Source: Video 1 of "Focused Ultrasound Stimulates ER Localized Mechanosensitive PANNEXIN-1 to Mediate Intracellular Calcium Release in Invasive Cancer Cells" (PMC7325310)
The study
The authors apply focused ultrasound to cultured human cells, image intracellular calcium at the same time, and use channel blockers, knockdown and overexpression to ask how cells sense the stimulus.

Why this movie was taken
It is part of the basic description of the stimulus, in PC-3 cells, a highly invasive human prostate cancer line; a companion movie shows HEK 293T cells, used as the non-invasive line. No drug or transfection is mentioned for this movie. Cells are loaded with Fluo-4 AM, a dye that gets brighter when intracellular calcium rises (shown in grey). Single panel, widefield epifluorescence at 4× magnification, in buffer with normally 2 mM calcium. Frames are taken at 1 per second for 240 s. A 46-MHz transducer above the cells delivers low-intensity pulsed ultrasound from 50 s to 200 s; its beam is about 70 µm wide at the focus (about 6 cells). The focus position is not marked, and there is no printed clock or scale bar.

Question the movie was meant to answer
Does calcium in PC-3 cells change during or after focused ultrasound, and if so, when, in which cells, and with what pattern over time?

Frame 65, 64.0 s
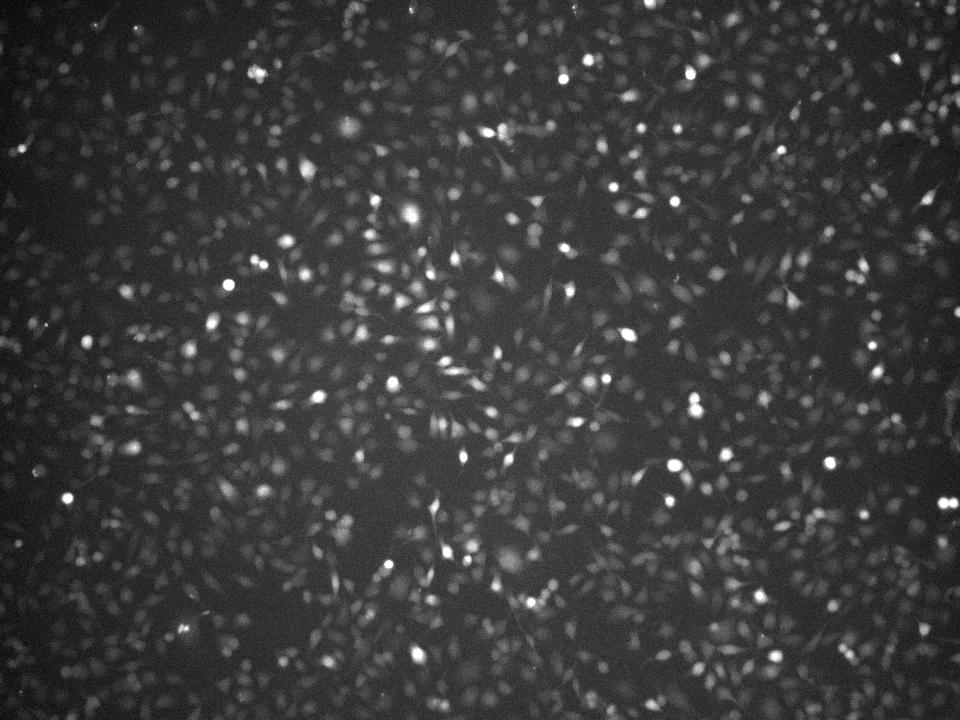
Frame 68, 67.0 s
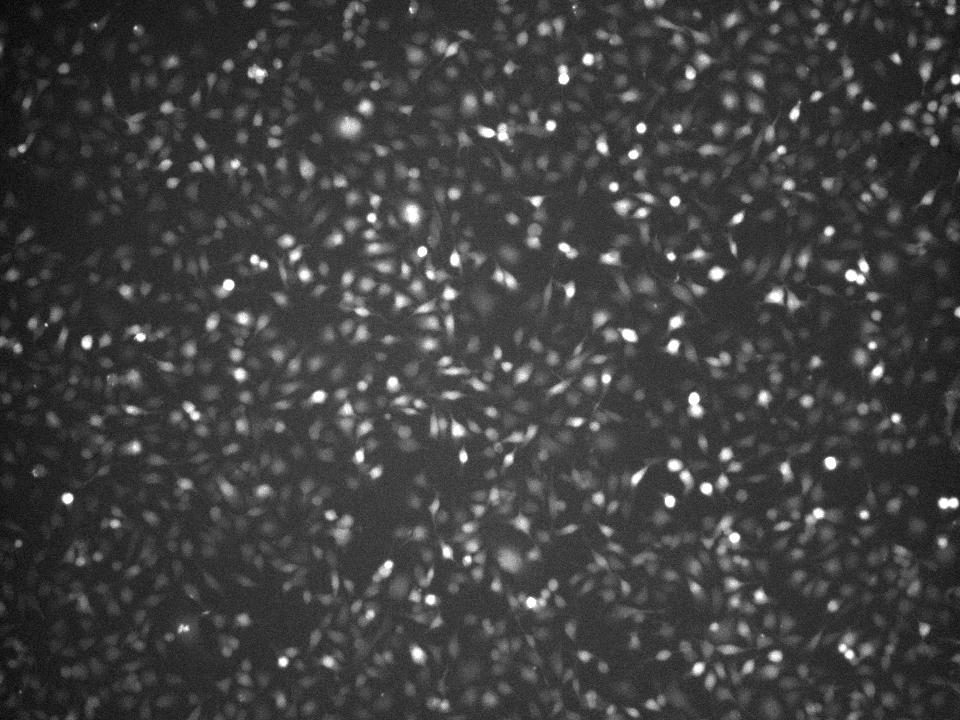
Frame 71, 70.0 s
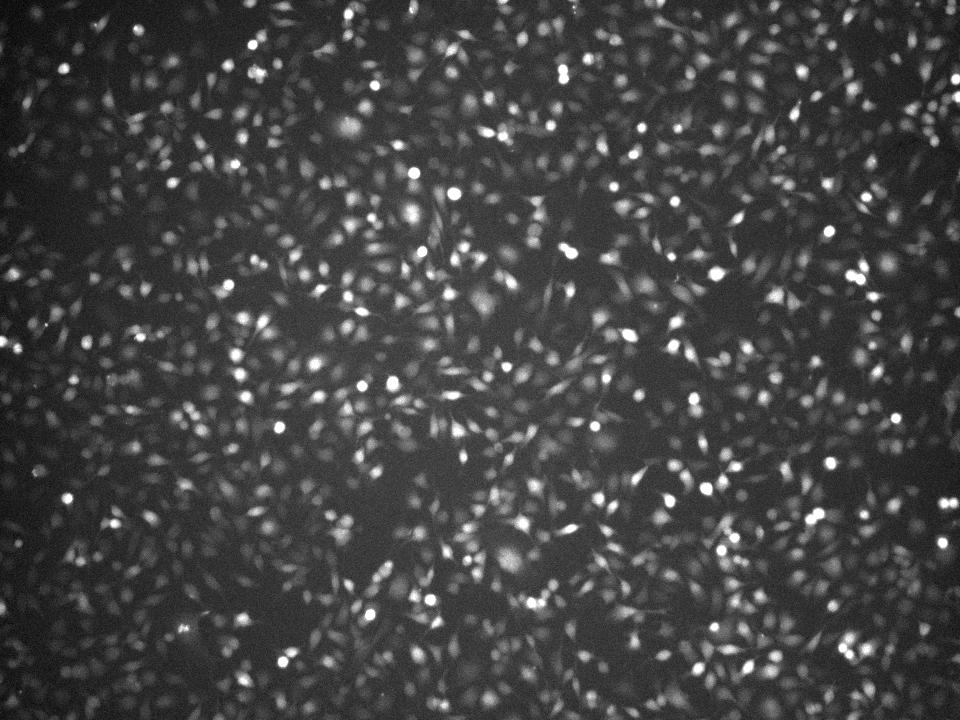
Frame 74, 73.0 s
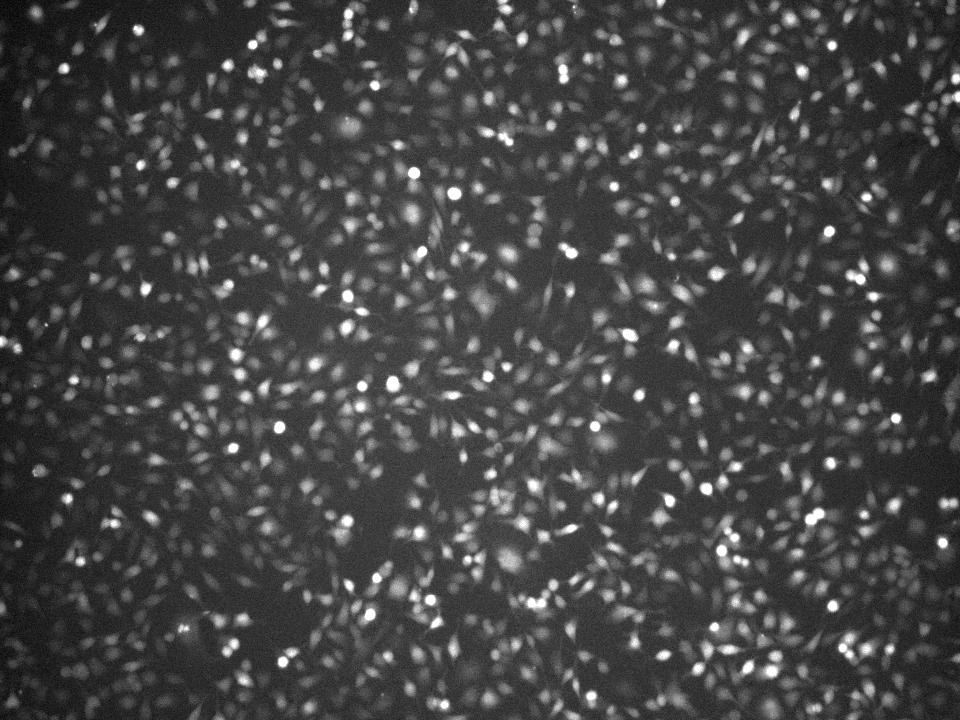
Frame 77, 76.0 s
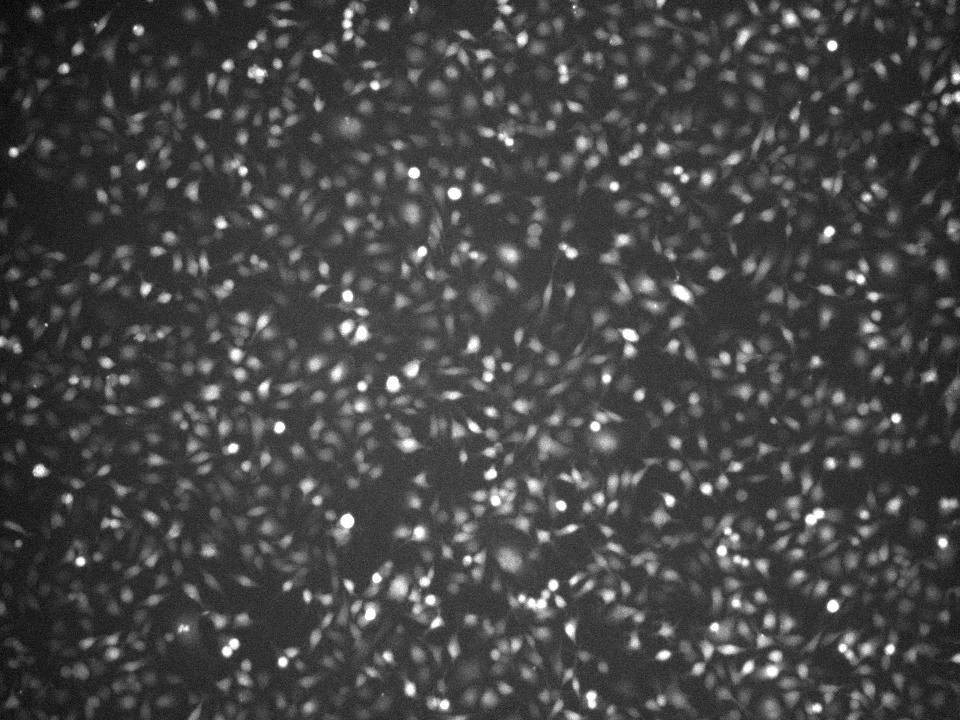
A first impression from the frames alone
Touching neighbours fire together once, then keep separate calcium clocks whose lag grows each cycle. Both cells are bright at about 64-67 s. Afterwards they are bright in turn: the lower one at about 96-99, 130, 164 and 198 s, the upper one at about 109, 144-150 and 182-185 s. The lower cell repeats about every 34 s and the upper about every 38 s, so the lag widens from roughly 10 s to roughly 20 s over three cycles. Two uncoupled oscillators released by a common start would do exactly this. Cells that relay ATP or share calcium or IP3 through gap junctions would tend to pull each other into step. The pair therefore suggests (inference) that after the first response each PC-3 cell runs its own release-refill cycle, even in contact with a firing neighbour, and that a neighbour's spike neither triggers nor resets it. The notes described these spikes separately and missed the pairing.

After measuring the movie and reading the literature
Touching cancer cells keep separate calcium rhythms
After ultrasound makes two touching prostate-cancer cells flash with calcium within a second of each other, each goes on flashing at its own interval and they drift apart, as most touching and far-apart cells in these films do.

Not tested, and not testable here: whether gap junctions or ATP shape the later spikes, and whether a store release-refill cycle sets the interval. No supplied film blocks either pathway during oscillation.

What is seen is clear. Two adjoining round PC-3 cells flash within a second of each other as the ultrasound-evoked response arrives, then take turns. The lower cell fires at 62, 94, 128, 162 and 193 s, the upper at 63, 106, 143 and 181 s; the lag is 0.95, 12.5, 15.4, 19.6 s. Each spike fills one outline and drift is under half a pixel. Most of the lag comes from the upper cell's long first interval, with 3-4 s per cycle afterwards, so the steady widening described by the first reader is only roughly right.

Separate rhythms fit this pair: the interval ranges do not overlap, and the lower cell keeps 31.6-34.3 s wherever the upper fires. A growing lag alone proves little, because 93% of far pairs show it too. The real question is whether touching matters.

In three PC-3 films, 34 of 37 clearly separated touching pairs do not keep step and 20 have no later coincidence. Interval length against the neighbour's phase matches far pairs in all four bins; a 20% reset would have been found, a 10% one often missed. So neighbours do not strongly trigger or reset each other.

The stronger claim, that they never do, is not supported. Coincidence is slightly above the far-pair level in every analysis: 0.212 against 0.150-0.157, with p from 0.044 to 0.064 in the strict set and 0.10 to 0.24 under other pair definitions. Three pairs keep step where 1.5 are expected (p = 0.18). One si-negative pair stays within 1-2 s for five spikes. Weak coupling, or sister cells with similar periods, could explain this. A larger early excess was partly single cells counted twice.

The paper attributes spread to ATP, and earlier work found gap junctions unnecessary for the wave. That the relay acts strongly only once is inference.

Figs 3D and 4C overlay cells with clustered first spikes and scattered later ones; no figure opened shows touching pairs. Asynchronous adjacent cells are already reported in MDCK sheets. What remains new is the timing after a shared start in touching PC-3 cells with a distance control: a modest new case of a known kind.

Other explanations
1. Weak coupling, or coupling in a few pairs (about 25%). For: consistent small excess, 3 of 37 locked, one pair within 1-2 s for five spikes. Against: p = 0.06-0.18 after most choices; locked pairs 3 vs 1.5 expected. Weak triggering of several per cent, or resetting of 10% or less, is not excluded.
2. Noisy intervals rather than fixed clocks as the main reason lags grow in the population (about 25%; can act together with the main explanation). For: median interval CV 0.13 in 186 cells. Against in this pair: non-overlapping interval ranges.
3. This pair is moving to antiphase (about 4%). For: only about 0.25 cycle of drift after the second spike. Against: phase passes 0.46 to 0.62 without slowing.
4. Sister cells with similar periods explain the locked pairs, not coupling. Untestable here; period matching lowers the p value little (0.060 to 0.064).
5. Artefact: one cell, overlap, glare, drift (about 1%). Against: checks.

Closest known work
Nearest: PMC13244296 (opened at passages). Adjacent MDCK cells oscillate asynchronously and independently of juxtaposed cells (6 cells). Same: touching neighbours out of step. Differs: spontaneous steady state, no common start, no lag measurement or far-pair control in the passages read.
PMC5545605 (opened at passages): same assay and PC-3 cells; single, double, oscillating cells; wave survives without gap junctions and crosses a scraped gap. Differs: no neighbour timing in passages read.
PMC6409003 (opened at passages): wound wave followed by IP3-mediated oscillations in corneal endothelium; no pair timing in passages read.
PMC2917103 (opened at passages): spike intervals are random and individual to cells. Differs: model and astrocytes, no touching pairs.
PMC6299091, PMC11775451 (abstracts only): the opposite case, synchronised oscillations.
Left as new: timing after a shared ultrasound-evoked start in touching PC-3 cells, compared with far pairs.

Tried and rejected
First pair analysis showed large excess synchrony (0.255 vs 0.153 main; 0.425 vs 0.171 si-negative). Inspection showed much was one cell detected twice. The a check set dropped unresolved pairs with trace correlation above 0.6, which biases against coupling, so its power of 0.93 for 10% triggering should not be leaned on. Checks use the dark gap alone; that rule also drops the target pair (dip 0.03 in the mean image). 'Touching' means centres 6-15 px apart; membrane contact is not resolved at 4x. Cells with fewer than 3 spikes are excluded; weak late spikes can be missed. Pairs sharing a cell are treated as independent, and the three films are pooled, so p values are approximate.

